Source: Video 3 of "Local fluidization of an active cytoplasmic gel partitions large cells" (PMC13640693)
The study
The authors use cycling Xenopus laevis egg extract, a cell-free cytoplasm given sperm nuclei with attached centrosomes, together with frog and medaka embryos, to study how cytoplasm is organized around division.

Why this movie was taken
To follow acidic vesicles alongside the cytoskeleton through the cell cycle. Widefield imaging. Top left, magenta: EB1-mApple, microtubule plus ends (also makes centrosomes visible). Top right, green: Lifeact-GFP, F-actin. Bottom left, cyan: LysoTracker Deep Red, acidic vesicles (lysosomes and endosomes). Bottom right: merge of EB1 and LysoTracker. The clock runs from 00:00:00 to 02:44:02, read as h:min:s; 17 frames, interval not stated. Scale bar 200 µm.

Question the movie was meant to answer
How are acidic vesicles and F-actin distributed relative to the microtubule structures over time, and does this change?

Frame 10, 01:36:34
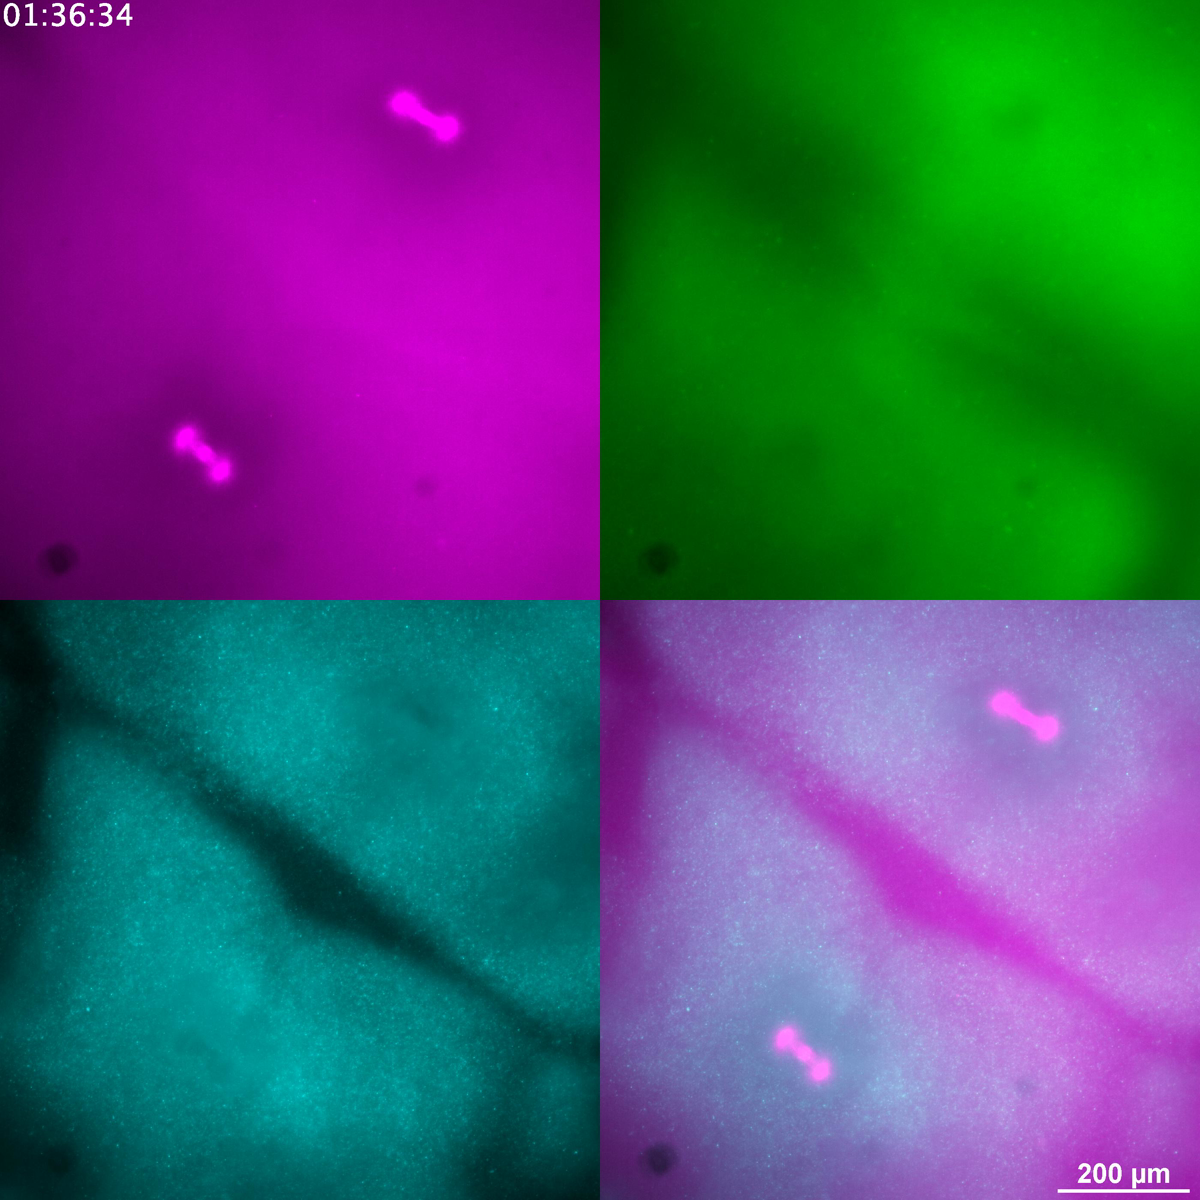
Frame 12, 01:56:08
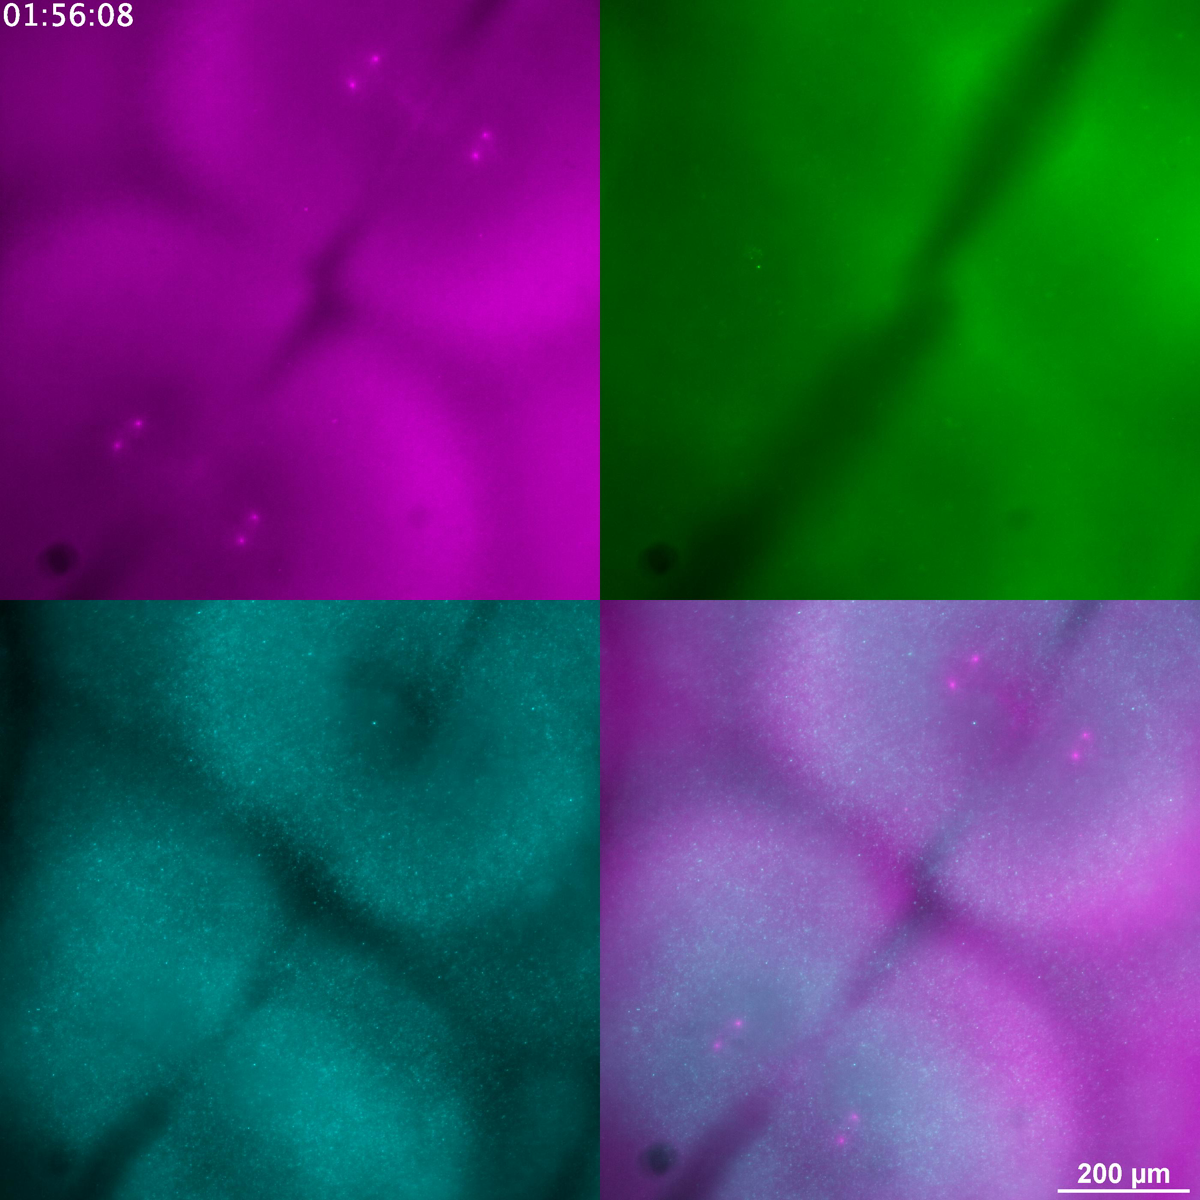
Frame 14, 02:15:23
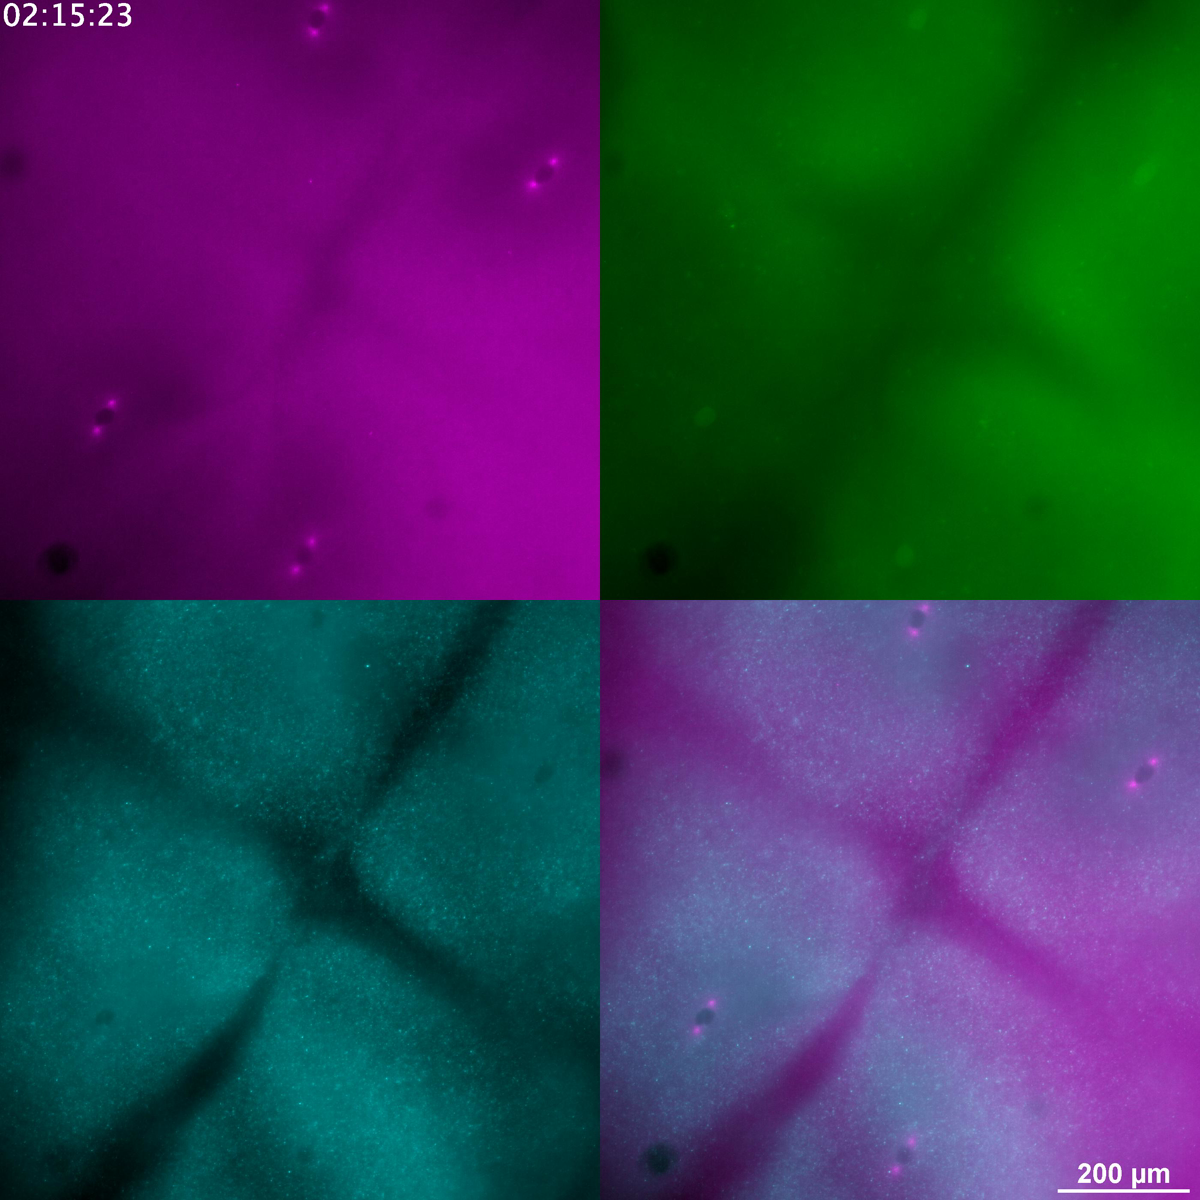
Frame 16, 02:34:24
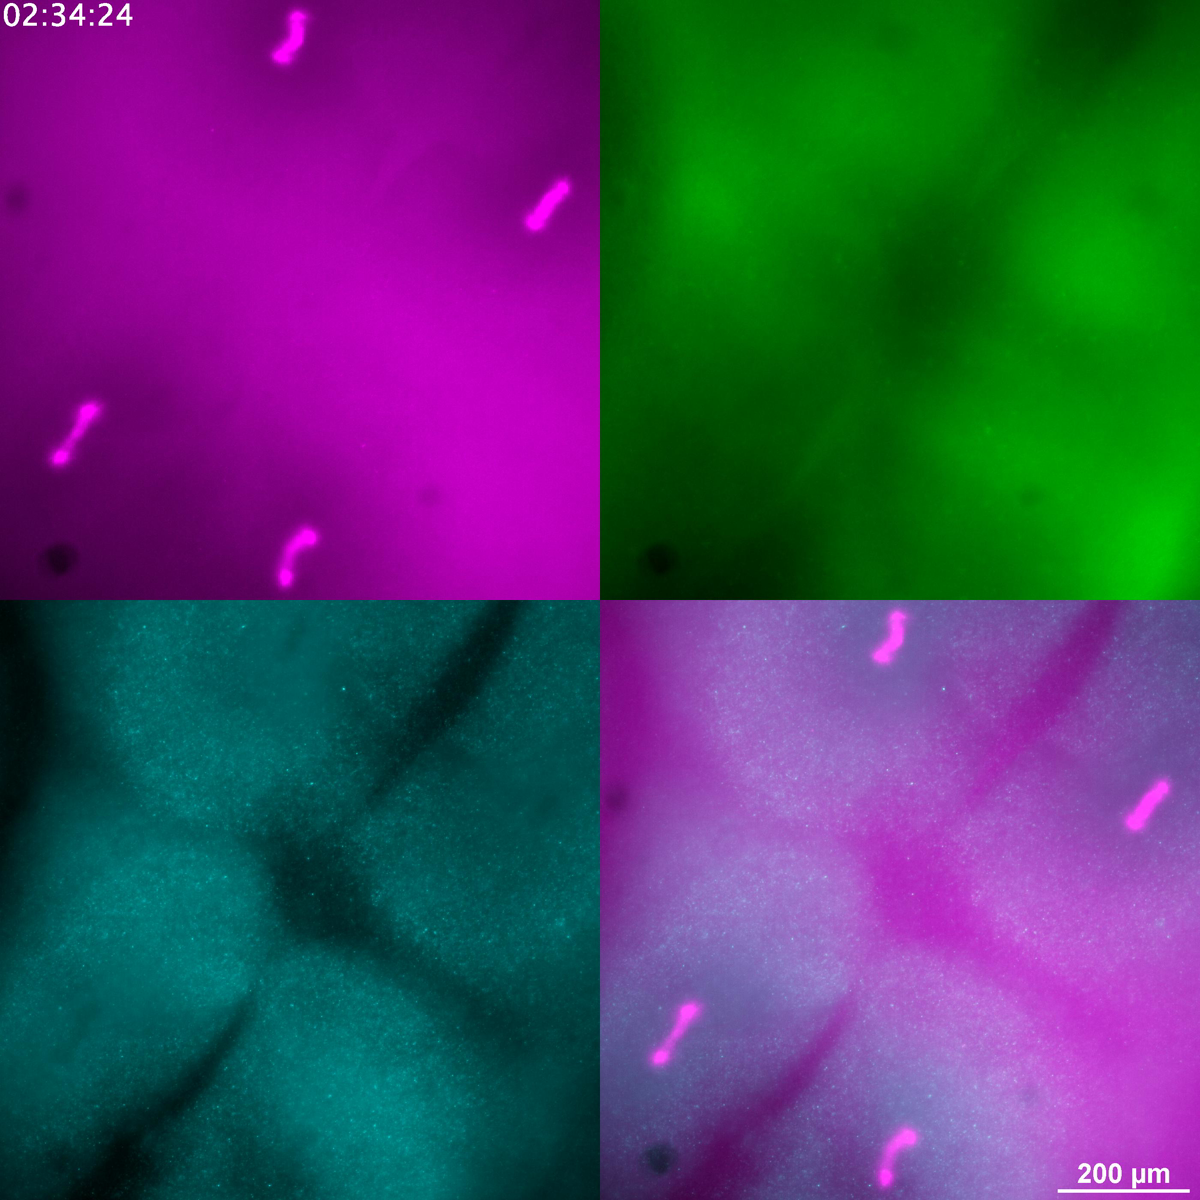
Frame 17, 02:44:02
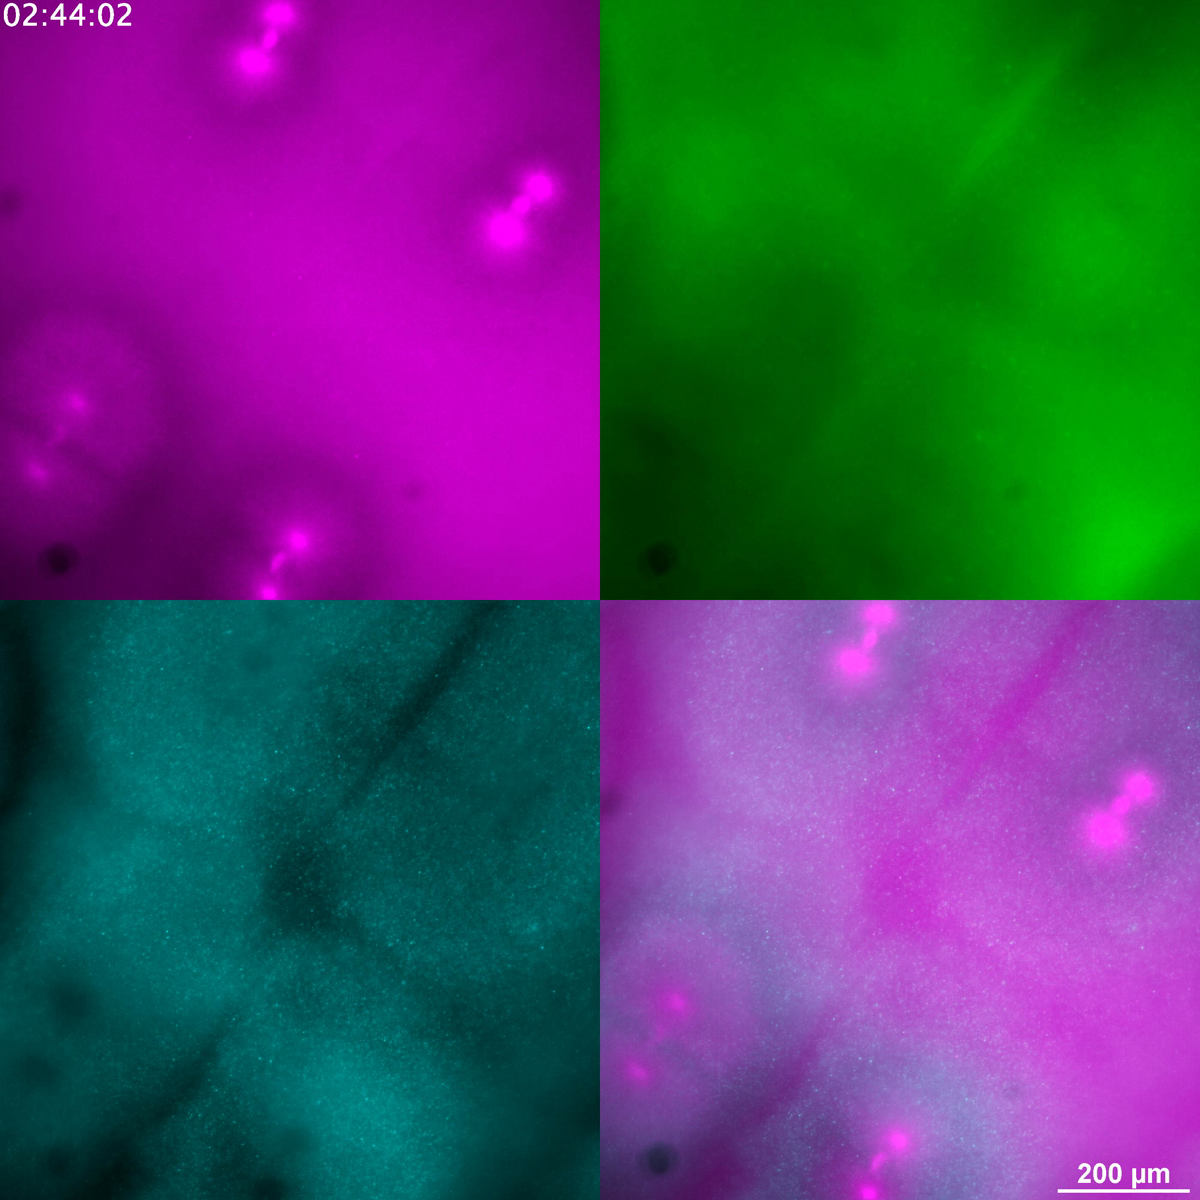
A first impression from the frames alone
F-actin probe refills, then becomes brightest, inside clefts that acidic vesicles have left. Seen: Lifeact is dark at the midplane in interphase. In mitosis it bridges the cleft (frame 10), forms a bright band inside the still vesicle-poor cleft (frame 11), and returns as thin straight streaks along the newer clefts (frames 16-17). The sign flip recurs in two mitoses, so actin and vesicle boundaries are separable. Inference: once midplane inhibition fades, the cleared strip may offer fresh monomer and little membrane, favouring assembly. Relaxation of the two sides could also compress or align filaments into bundles. The returning actin might then act as a seal that keeps vesicles out. Probe filling a vesicle-free volume could explain refilling, but less easily thin streaks brighter than the flanks.

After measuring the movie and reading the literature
Bright actin-probe streaks need no actin filaments
In one movie of frog egg extract, an actin marker turns locally bright inside three vesicle-poor gaps at mitosis, but a gap in a drug-treated extract reported to lack actin filaments is about as bright, so loose marker filling the gap is the likeliest cause.

Three tests could not be run: an inert dye in the same extract, a second F-actin probe, and a second actin-intact Lifeact movie. The mechanism is therefore inferred.

The event is real. In 3 of 3 clefts measured, over two mitoses of one actin-intact movie, Lifeact (F-actin probe) is dark in interphase, then fills the gap and becomes slightly brighter than the flanks while acidic vesicles remain depleted. At the first midplane Lifeact contrast goes from -0.15 (frame 9) through -0.04 (frame 10) to +0.15 (frame 11), with vesicles 52-62% below the flanks. The south-west cleft flips by frame 16 and the north-east by frame 17; asters regrow first on the earlier side. No Lifeact pixel is saturated.

The proposed meaning, new or bundled filaments forming a seal, is not supported. A second file (media-6.avi) is, by its labels and vesicle aggregates, the latrunculin B movie, which the authors report lacks F-actin. There the vesicle-poor cleft is bright in 7 of 7 profiles, +0.04 to +0.18, in interphase and mitosis, and vesicle-rich pole clusters are dark. Lifeact gained per LysoTracker lost is 0.22-0.30 in intact ridges and 0.18-0.52 in latrunculin. Thin streaks occur there too. So a bright streak need not mean filaments. Loose probe in organelle-poor cytosol, or less scattering there, is enough; in intact interphase, loss of bound probe would hide it (inference). The seal idea has the wrong sign: vesicle contrast weakens as the ridge appears in 3 of 3 clefts.

Several measurements sit badly with this. EB1, also soluble, shows a broad hump but no narrow ridge; it mostly fails to mark the latrunculin cleft too, so it cannot decide. The frame 11 band fills only part of the vesicle cleft, and two frame 17 peaks are off-centre. The fitted cleft angle varied. Latrunculin is a separate sample. I put loose probe at about 70% and some filament contribution at about 20%.

What survives is small: in this movie the F-actin-probe gap closes at the next mitosis while the vesicle gap persists, weakened. The paper states that organelle depletion is often stable beyond the following mitosis and reports the interphase F-actin gap; its text, as read, does not describe the refilling. No figure image could be opened, and Extended Data Fig. 3a may show it. The nearest other paper opened, PMC7759381, reports local F-actin disassembly at such zones.

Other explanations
1. New or bundled filaments in the cleft (reader's reading), about 20%, including a minor contribution on top of loose probe. For: narrow straight ridges at NE f17 and SW f16; partial and off-centre bands; no narrow EB1 ridge. Against: similar amplitude per vesicle loss and similar thin streaks in LatB.
2. Compression of existing actomyosin, about 7%. For: the vesicle cleft narrows as it brightens (78 to 49 px f9-11; 46 to 31 px NE f15-17); mitotic bulk contraction is in the Extended Data Fig. 6d legend. Against: the LatB cleft also narrows and brightens between f7 and f8.
3. Focus, illumination or display alone, about 3%. Against: three clefts, opposite signs in two channels, no saturation.
4. Actin seal keeping vesicles out: not supported. Vesicle contrast weakens as the ridge appears in 3 of 3 clefts (-0.624 to -0.521; -0.535 to -0.440; -0.526 to -0.396), and the cleft exists in LatB. No mixing rate was measured.

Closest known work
PMC13640693 (source, opened): same extract, interphase F-actin gap and lasting organelle gap; the later Lifeact sign flip is not described in the text read.
PMC7759381 (opened, passages; nearest other paper): local F-actin disassembly at CPC-positive zones between asters in actin-intact egg extract, Lifeact-GFP; passages read contain no recovery at the next mitosis and no bright ridge. It cites Field et al. 2019, which a search did not return, so not opened.
PMC9508076 (opened, passages): organelle-poor borders in egg extract with protein diffusion approaching organelle-depleted cytosol; supports cytosol-like borders, no probe brightness result in passages read.
PMC12516129: abstract only.
Left as new: only the different lifetimes of the F-actin-probe gap and the vesicle gap, in one movie.

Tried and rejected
EB1-mApple as inert reference: rejected as insensitive. First profile run gave no output, replaced by a check. Four of five movies opened have no Lifeact: Tau over 4 h, medaka flow, bead flow, needle stretching. Whole-field Lifeact rise in mitosis (110 to 133) not used as evidence of polymerisation: EB1 also rises and display scaling or thickness may contribute. Figure images unavailable.

